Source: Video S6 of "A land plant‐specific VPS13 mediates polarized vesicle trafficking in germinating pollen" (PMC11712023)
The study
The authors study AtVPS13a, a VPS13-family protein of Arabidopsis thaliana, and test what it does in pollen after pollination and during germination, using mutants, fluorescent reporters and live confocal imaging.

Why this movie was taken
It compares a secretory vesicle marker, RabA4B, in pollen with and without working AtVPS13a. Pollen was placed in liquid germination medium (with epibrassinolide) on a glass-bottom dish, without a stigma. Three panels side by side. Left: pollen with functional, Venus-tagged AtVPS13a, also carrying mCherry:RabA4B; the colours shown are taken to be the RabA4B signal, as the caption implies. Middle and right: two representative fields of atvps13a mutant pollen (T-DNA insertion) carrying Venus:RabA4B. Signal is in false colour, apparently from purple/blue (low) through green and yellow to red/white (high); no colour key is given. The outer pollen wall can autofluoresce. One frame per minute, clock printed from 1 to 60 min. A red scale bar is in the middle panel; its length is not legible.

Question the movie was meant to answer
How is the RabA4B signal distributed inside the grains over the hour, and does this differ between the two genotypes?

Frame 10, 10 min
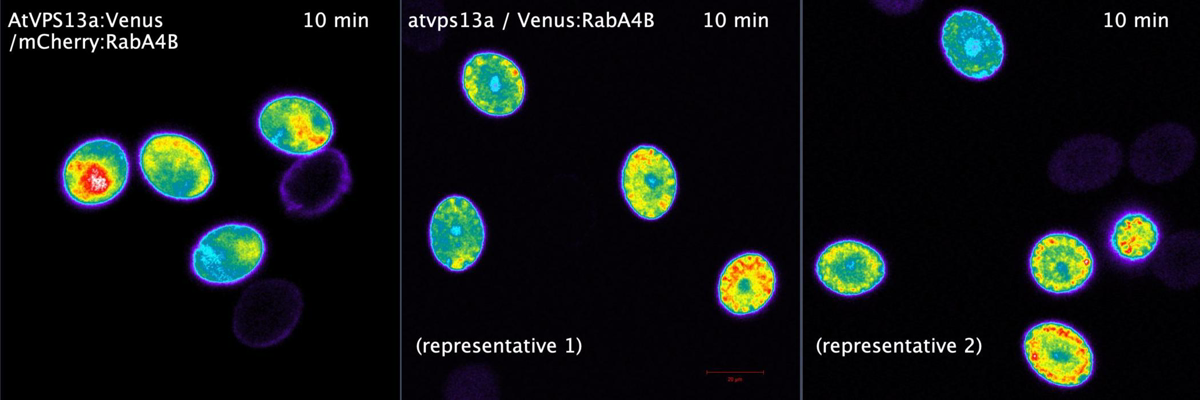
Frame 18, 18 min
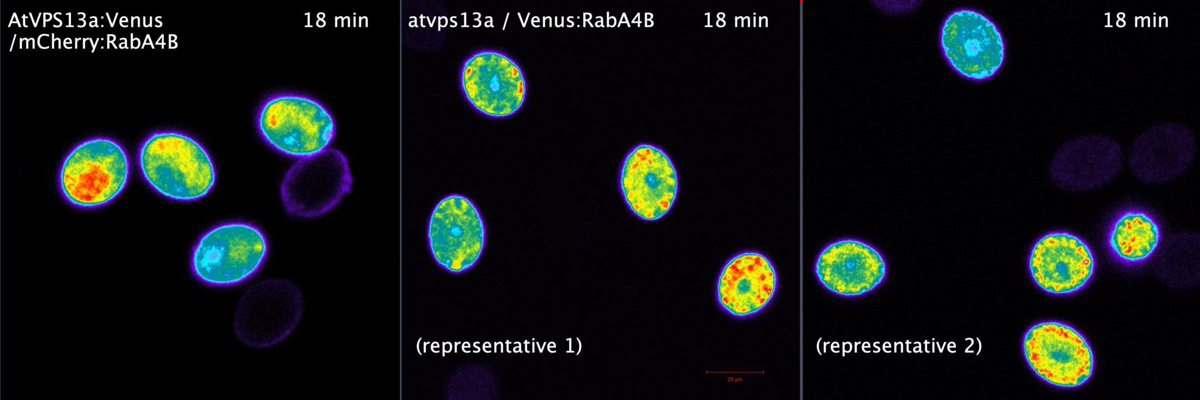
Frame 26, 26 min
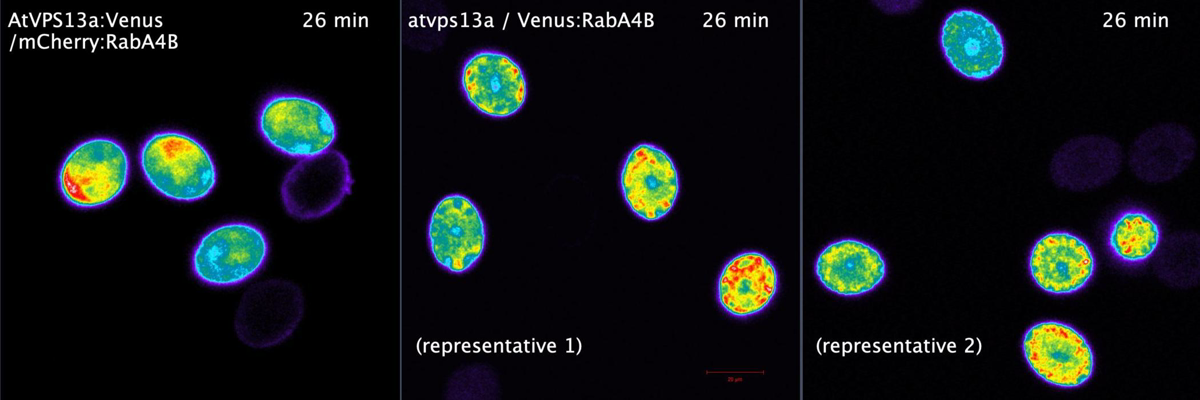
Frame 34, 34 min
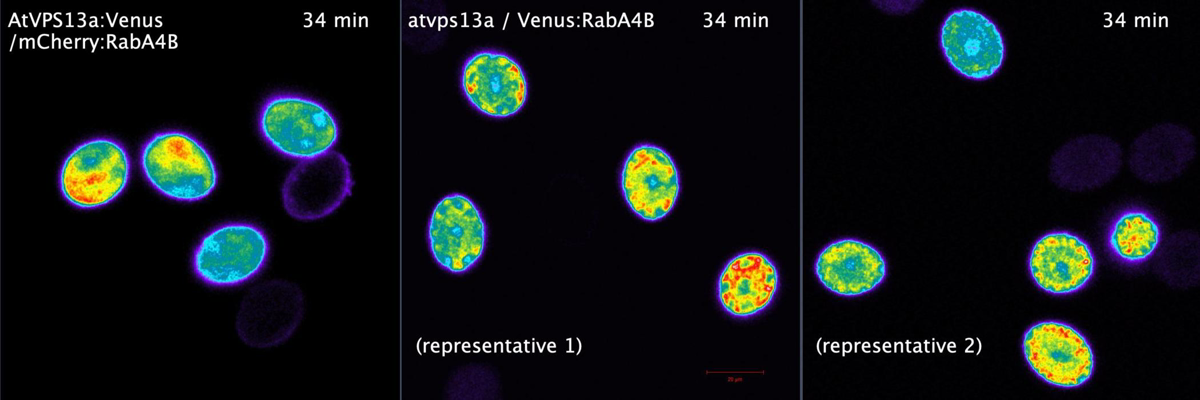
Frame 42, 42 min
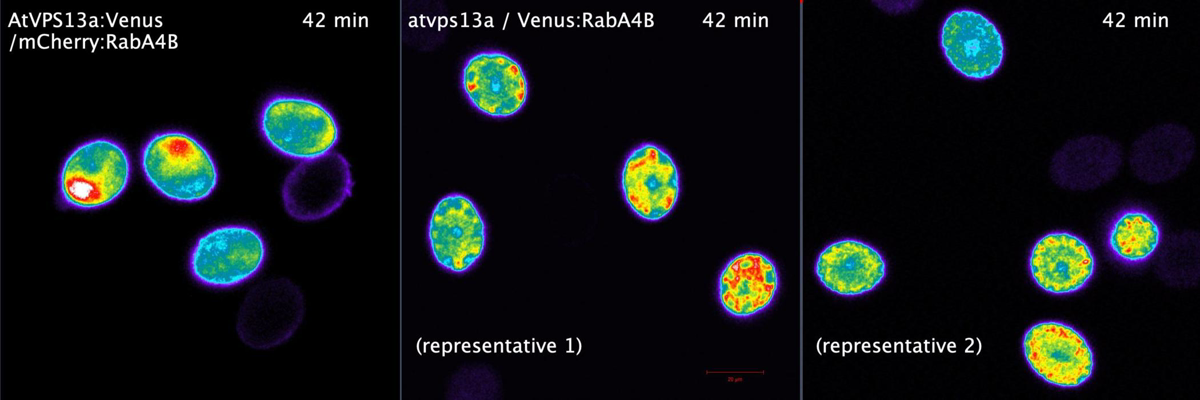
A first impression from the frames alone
A cortical site empties and refills with RabA4B, as if a landmark outlasts the vesicles. Seen: the cap is strong around 7, 16, 22-24, 29-31, 38-43, 49-50 and 56-58 min. It weakens or spreads between some of these, most clearly at 44-46 and 51-53, and then returns to nearly the same cortex, where the outline becomes slightly peaked. Inference: a persistent cortical mark (ROP module, lipid domain, thinner wall or aperture) recaptures vesicles after delivery or actin flow lapses. The return to the site is clear; regular pulsing is only suggestive because it rests on one grain at 1 min sampling.

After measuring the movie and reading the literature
Vesicles fade and refill one pollen cortical site
In one Arabidopsis pollen grain with working AtVPS13a, a cloud of secretory vesicles under one patch of the cell edge fades and recovers to seven peaks in an hour at nearly the same place, and the source paper already shows this grain and plots what appears to be this trace.

Before a pollen tube emerges, secretory vesicles collect beneath one part of the grain's edge. The first reader saw this cloud fade and return in one grain and proposed that a lasting cortical mark recaptures vesicles. That cause cannot be tested here: there is no landmark, actin or calcium reporter in this grain, and one optical plane.

The behaviour is real, with one correction. The left panel is the same recording as Video S3, measurable there with AtVPS13a and bright field. The site peaks seven times, at 7, 16, 23, 31, 42, 50 and 57 min. With the site fixed from the first half hour, the brightest sector lies within 30 degrees of it in 30 of 30 later frames. But it does not empty: it stays above the grain mean in 60 of 60 frames. Focus and total signal do not follow the cap, and the opposite side tends to gain as it weakens, so vesicles probably redistribute. The outline gains about half a micrometre there. Timing is not shown to be regular (p = 0.29), and cap strength also tracks falling segmented area (r = -0.47).

In the other three functional grains, 4 of 5, 4 of 5 and 4 of 4 polarity peaks fall near their early site, with more wandering. Constancy alone means little: 3 of 8 mutant grains are equally constant because they barely change. Fading plus return is what the functional grains show; fluorophores differ between genotypes.

Leftover vesicles, AtVPS13a, wall geometry or local calcium entry could hold the place as well as a separate landmark. AtVPS13a falls and rises with RabA4B (r = 0.85), so it is not a constant mark.

The source paper contains the observation. Fig. 6a shows this grain with a region at this site. The top-middle trace of Fig. S10a has the same series of peaks (match inferred), and Fig. 6c analyses 'oscillating fluorescence peaks'. Fig. 4d shows AtVPS13a leaving and returning to the tube site. In separate calcium-reporter grains AtVPS13a peaks about 2.7 min after calcium; Video S4 shows repeated rises of both at one site in another grain. Elsewhere, SEC3A oscillates at the future site and ROPGEFs come, vanish and return.

The best account is repeated vesicle accumulation at an established germination site. What remains is an angular measurement and an untested landmark hypothesis. A useful test would image RabA4B with ROPGEF or SEC3A in three dimensions.

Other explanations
1. Separate landmark (ROP/ROPGEF, lipid, exocyst) outlasts the vesicles: plausible, about 40%, untested; compatible with the best explanation. For: 30 of 30 held-out frames return within 30 degrees. Against: the site was above the grain mean in 60 of 60 frames, so leftover vesicles or AtVPS13a could hold it; AtVPS13a falls with RabA4B, so it is not a constant mark; published ROPGEFs are themselves transient there. 
2. Thin wall, aperture or shape: about 25% as contributor; the bulge may be cause or result. Static mutant patterns (3 of 8 grains) show that position can be constant without any pulsing. 
3. Streaming of vesicle-rich cytoplasm through the plane: about 30% as contributor; supported by the 44-47 min streak and opposite-side anticorrelation (-0.46 to -0.73 in 4 of 4 functional grains); alone it does not predict one site. 
4. Focus, movement, display artefact: under 7%; sharpness and total do not follow the cap, but one plane cannot exclude axial movement, and Venus/mCherry covariation may partly reflect shared section or accessible volume. 
5. Random slow fluctuation explains the timing but not the held-out position.

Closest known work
Nearest: PMC11712023 (source, opened): same grain, marker and site, pulses plotted. New here: only the angular measurement. 
PMC5225640 (opened): SEC3A-GFP at the future germination site 'oscillated at this position'; says ICR1/RIP1 does likewise. Same behaviour, different protein. 
PMC12043234 (opened): GEF8/9/11 accumulate at the future site, are lost for minutes and reappear; domain can shift laterally. Same loss and return, different protein; argues against a constantly occupied GEF mark. 
PMC4404733 (opened): ARO1-GFP vesicles and F-actin polarise before germination; refilling not found in the passages read.

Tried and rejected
Complete emptying: rejected (above grain mean in 60 of 60 frames). Strict periodicity: not supported in B, A, D (p = 0.29, 0.47, 0.37); C p = 0.0085 but at the 15 min edge of the search with three intervals, uncorrected for four grains. Universal exact return: rejected; A peaks span -85 to -135 degrees and C moves from -35 to 165 then 125-135. Site chosen from the whole hour is circular, so replaced by the held-out test. Angular constancy as a genotype marker: rejected, 3 of 8 mutant grains score 100%. Focus or duplicate-frame artefact: not supported. First circular ROI failed on image size. S1: no clear second pre-emergence peak.

